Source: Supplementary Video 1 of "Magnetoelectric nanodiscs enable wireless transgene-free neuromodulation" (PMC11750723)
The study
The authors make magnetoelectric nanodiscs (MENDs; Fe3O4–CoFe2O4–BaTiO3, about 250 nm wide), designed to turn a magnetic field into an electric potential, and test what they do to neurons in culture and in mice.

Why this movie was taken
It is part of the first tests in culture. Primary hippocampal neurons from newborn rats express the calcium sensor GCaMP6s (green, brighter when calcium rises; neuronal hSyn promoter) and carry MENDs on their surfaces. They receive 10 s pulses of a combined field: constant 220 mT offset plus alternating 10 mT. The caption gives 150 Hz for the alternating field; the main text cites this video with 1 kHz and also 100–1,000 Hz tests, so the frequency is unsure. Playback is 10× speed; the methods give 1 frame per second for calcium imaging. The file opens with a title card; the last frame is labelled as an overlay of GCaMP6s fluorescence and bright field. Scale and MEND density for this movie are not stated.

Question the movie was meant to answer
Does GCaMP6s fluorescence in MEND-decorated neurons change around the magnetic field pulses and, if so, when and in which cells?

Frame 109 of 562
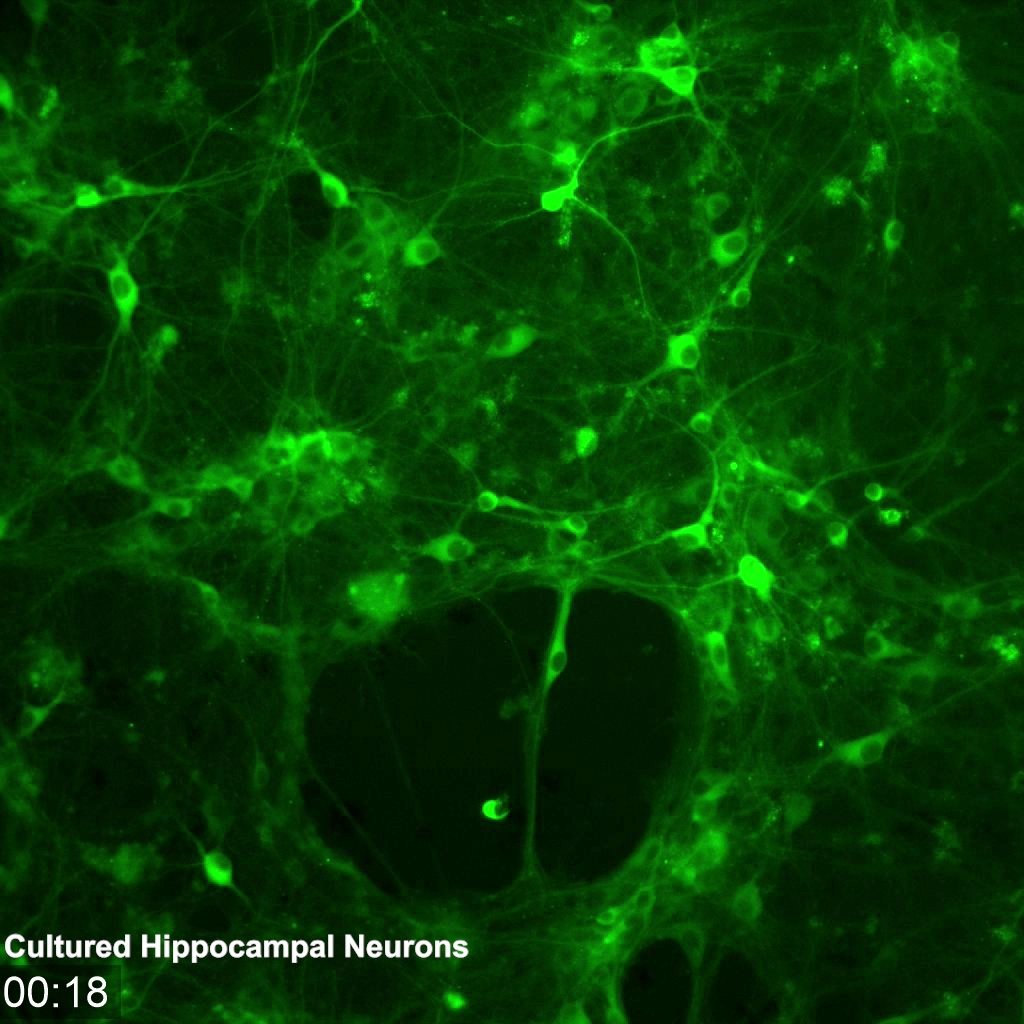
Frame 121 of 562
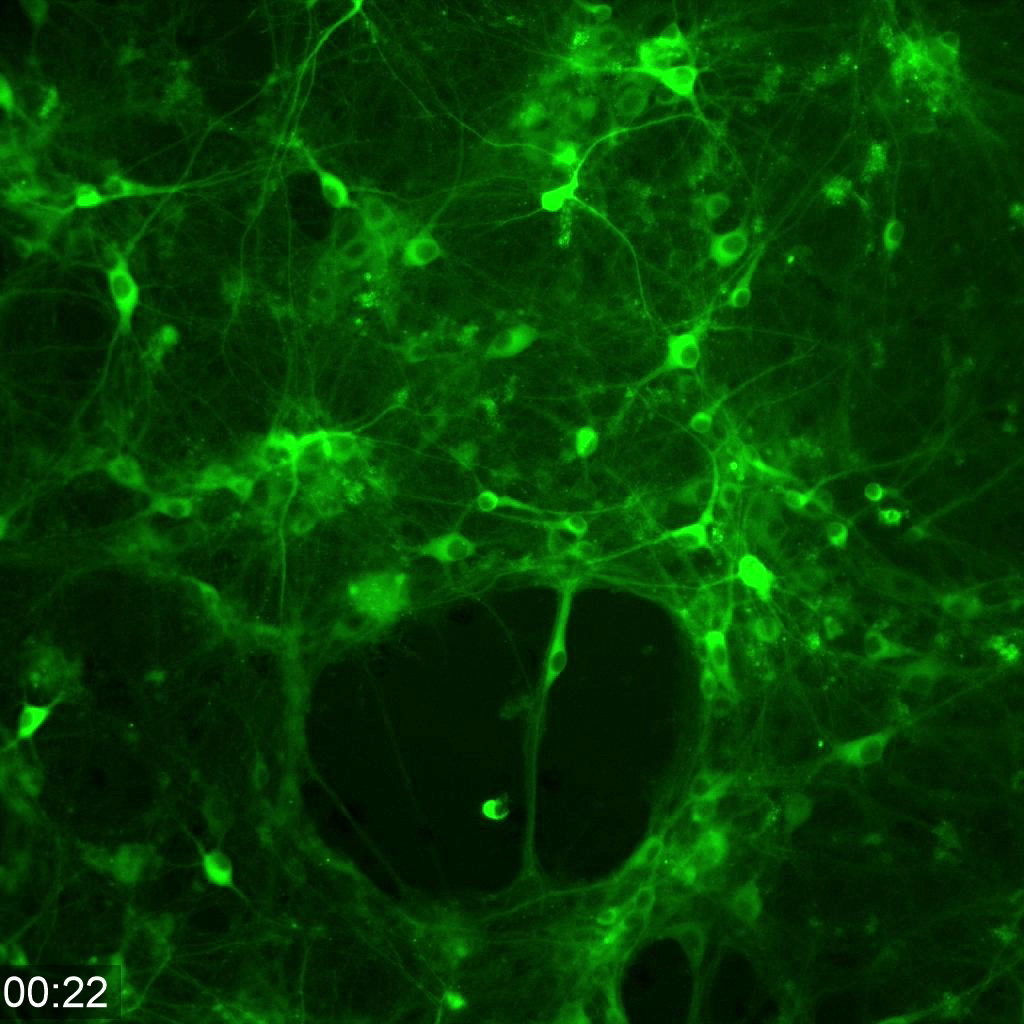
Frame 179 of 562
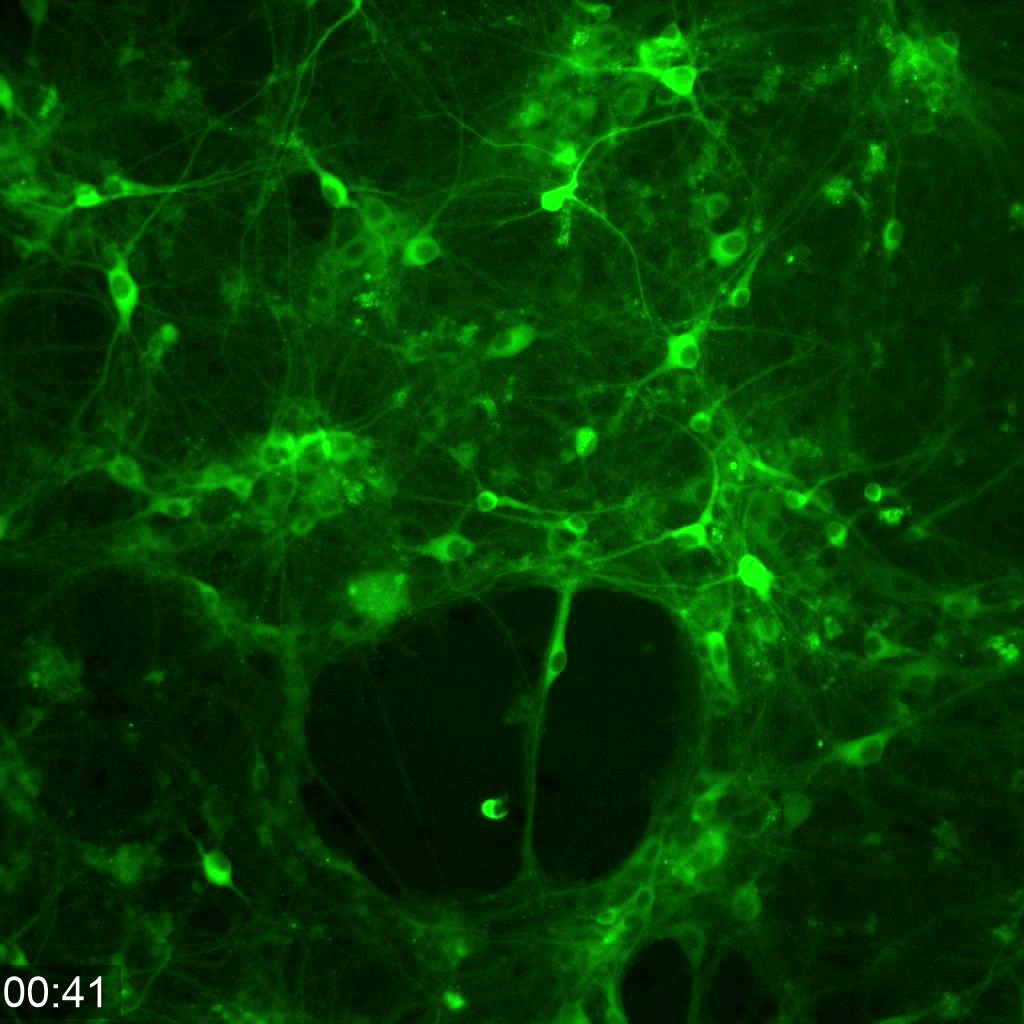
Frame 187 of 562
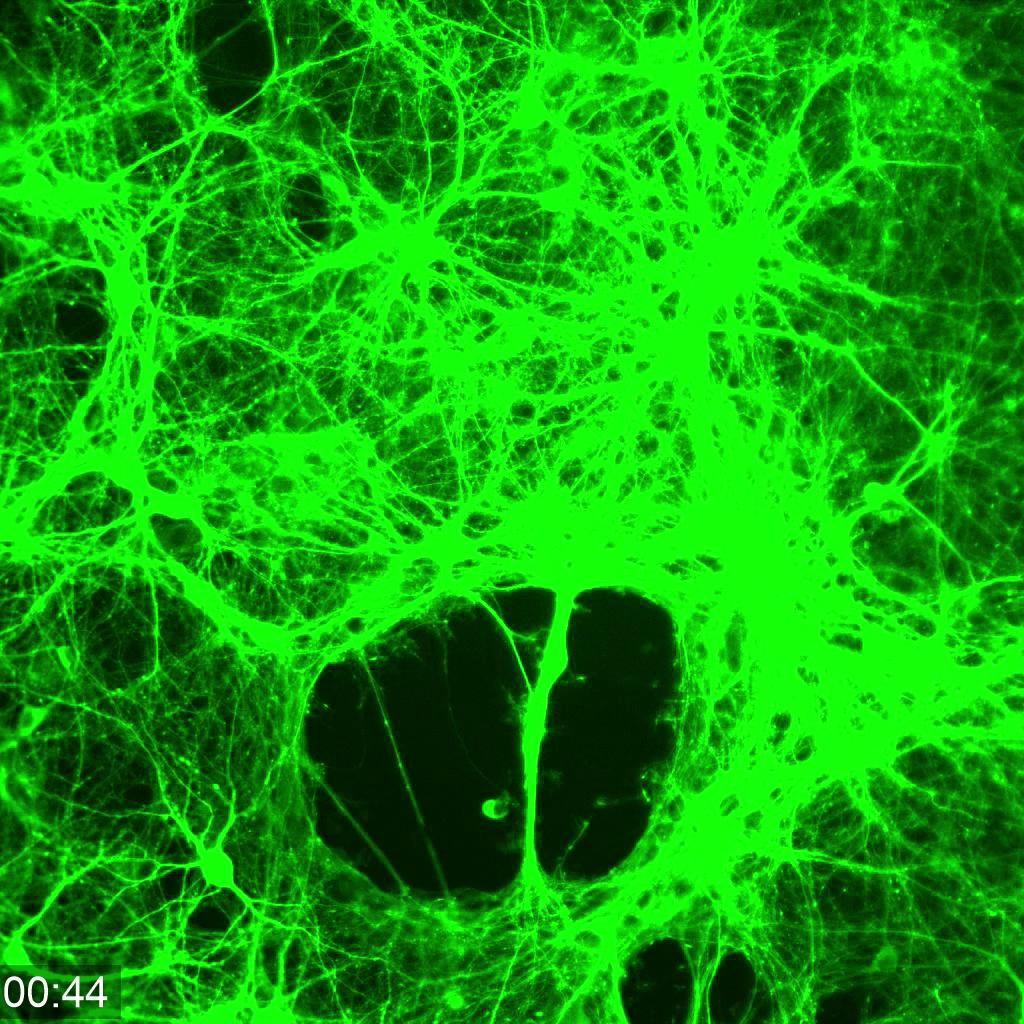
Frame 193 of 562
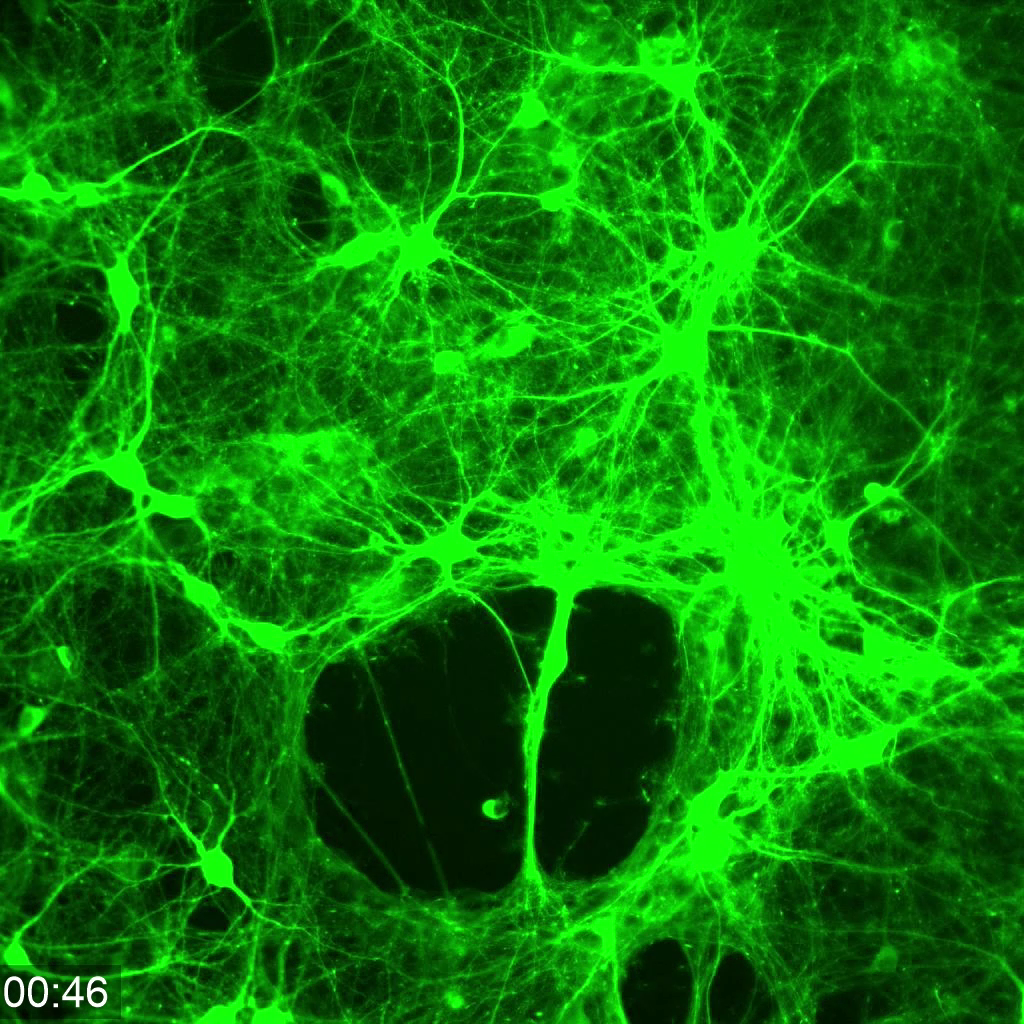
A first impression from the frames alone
One culture holds two separable burst ensembles, and the third pulse coincides with the small one instead of the large one. Frames 187 and 294 show culture-wide bursts filling large arbors, the bundle and the many-branched neuron. Near frame 121 (small burst at 00:20) and in frames 402–411 (01:56 and 01:58), activity is instead limited to the process below the left-hand cluster, long thin neurites on the gap's right and lower rim, a process at the upper border and a few small somata. The notes give a pattern correlation of 0.93 within large bursts and 0.17 or less between the two kinds. The small-burst processes are nearly invisible at rest, long and axon-like, and can fire twice within about 2 s. Networks often produce bursts of different sizes, but small bursts there are often failed versions of large ones. Here the membership differs. I infer, without proof, that the small ensemble may include interneurons or an axonal subnetwork whose firing vetoes or delays the large ensemble. That could explain why the third pulse brought no culture-wide burst.

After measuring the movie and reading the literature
A small neuron group can burst without the rest
In one dish of hippocampal neurons, a small set of cells with long thin processes fired together once before any magnetic pulse and twice during the third pulse while the neurons behind the two dish-wide bursts stayed almost silent, although part of the small set also joined those dish-wide bursts.

The question was whether this dish holds two kinds of burst with different members, and whether the small kind explains why the third magnetic pulse brought no dish-wide burst.

First, what went against it or could not be tested. The groups are not mutually exclusive. At the start of the first large burst 31 of 55 small-burst segments gained contrast. In the second, only 6 of 55 did so at the start, but one second later 14 of 29 unsaturated segments had, against 24% for shifted masks. So both large bursts draw in part of the small group, more weakly than its own bursts do. Cell type, inhibition and dependence on the field cannot be tested with these files.

What is seen is a one-way separation. Before any pulse, near 00:20, and twice at 01:56-01:58 during the third pulse, calcium rose in long thin processes below the left cluster, around the gap, at the top border, and in some somata. Of 55 segments defined in the third pulse, 42 also lit at 00:20. Of 122 large-burst segments, only 4, 4 and 6 lit at the three small peaks. Maps of small events resemble each other (0.65-0.75 at best match) and hardly resemble the large ones (0.23 or less), which match at 0.97.

The best reading is an intermingled, weakly coupled group that can fire alone; a local, easily triggered part of one graded network is a close rival. Its link to the third pulse is weak. It fired unprompted before, and shifted pulse trains cover at least one small event 40% of the time. Just before it fired in pulse 3, three or four neurons of the large group brightened and faded, as if a large burst had failed to start; this is one trial. A large burst also followed the earlier small event by about 22 s. A veto is not supported, though calcium imaging at one frame per second could miss one.

None of four other movies showed a second multi-cell group; one had a cell or pair firing alone.

The paper suggests excitotoxicity for the lost third response, with cell death in separate plates. Supplementary Fig. 13 plots faint events at about 21 and 117 s without comment. Cultures with several burst patterns built from sub-populations are already known, so this is one further example, from one dish and two small events.

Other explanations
1. Small burst as a partial or failed large burst. For: small-set segments take part in both large bursts (31/55 at L1 onset; 14/29 at L2 peak). Against: the cells that open the large bursts do not light in small events (4-6 of 122), and the small set lags at L2. A start that failed would be expected to show the large-burst leaders; the few that fired at 390-395 fit that better. In the narrow sense of a failed start 0.1; as a local part of one graded network 0.2.

2. Interneuron or axonal ensemble that vetoes or delays the large burst. For: long thin processes; no large burst in the remaining 30 s. Against: no marker; both sets co-fire in both large bursts; a large burst follows A by about 22 s; large mask shows no dip in B (88.6 to 94.5), though a GCaMP dip would be hard to see and stray light adds to it; large-set cells had already faded before B. Inhibitory identity 0.2; veto 0.05.

3. Field-evoked small burst. For: starts about 5 s into pulse 3, doublet, stronger than A. Against: same group fired at 00:20 without field; none in pulses 1 and 2; chance 0.4. 0.25.

4. Damage to the large set (paper's suggestion). For: at 1 ug/mm2 live cells fall to about 40% after three cycles in separate plates. It could explain the missing third large burst but not A. 0.35 as cause of the missing burst; short-term depression or high-frequency block equally open.

5. Saturation, light scatter or splice artefact. Against for A, B and the onsets: masks shifted at random reach only 0-5% of segments there. For at the large peaks: shifted masks reach 19-26%, so peak participation is measured poorly. 0.03 for the small events themselves.

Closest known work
Nearest: PMC4815764 (opened). Dissociated rat cortical cultures produce a repertoire of burst patterns built from sub-populations that are partly shared between patterns. Same: several reproducible burst types in one culture, with shared members. Differs: electrode arrays, cortex. What is left as new is only the case: neurites of an intermingled group seen directly in hippocampal culture, firing without 116-118 of 122 large-burst segments.

PMC6554329 (opened): alternating burst initiation zones with local depression. Same: one culture switches source. Differs: bursts typically recruit the whole network.

PMC4175468 (opened): bursts stay mostly in one of two connected hippocampal compartments. Differs: walls impose the separation.

PMC10987725 (opened): in hippocampal culture, GABAergic subgroups show agonist-evoked calcium rises before other cells. Bears only on the untested interneuron reading.

PMC10034414 (opened): cultured hippocampal interneurons synchronise, dominated by glutamatergic drive. Same caution.

PMC10245748, PMC6214252, PMC3795681: search results only, not opened.

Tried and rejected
- Mutual exclusivity: my first version rested on L2 onset only. Following segments through the burst with shifted-mask nulls showed part of the small set joins L2 later, so this was withdrawn.
- Raw difference-map correlation as proof of membership: replaced by local contrast, because peaks saturate and scatter light.
- Raw brightening of small somata as participation: flanks brighten too.
- Dip in large cells as a test of inhibition: none found, but the sensor is poor for it and no positive control exists, so uninformative.
- Video 3 frame 154: flagged as an odd event, map is noise.
- Cells brightening before B as part of the small set: they belong to the large set.
- First script ran out of memory.

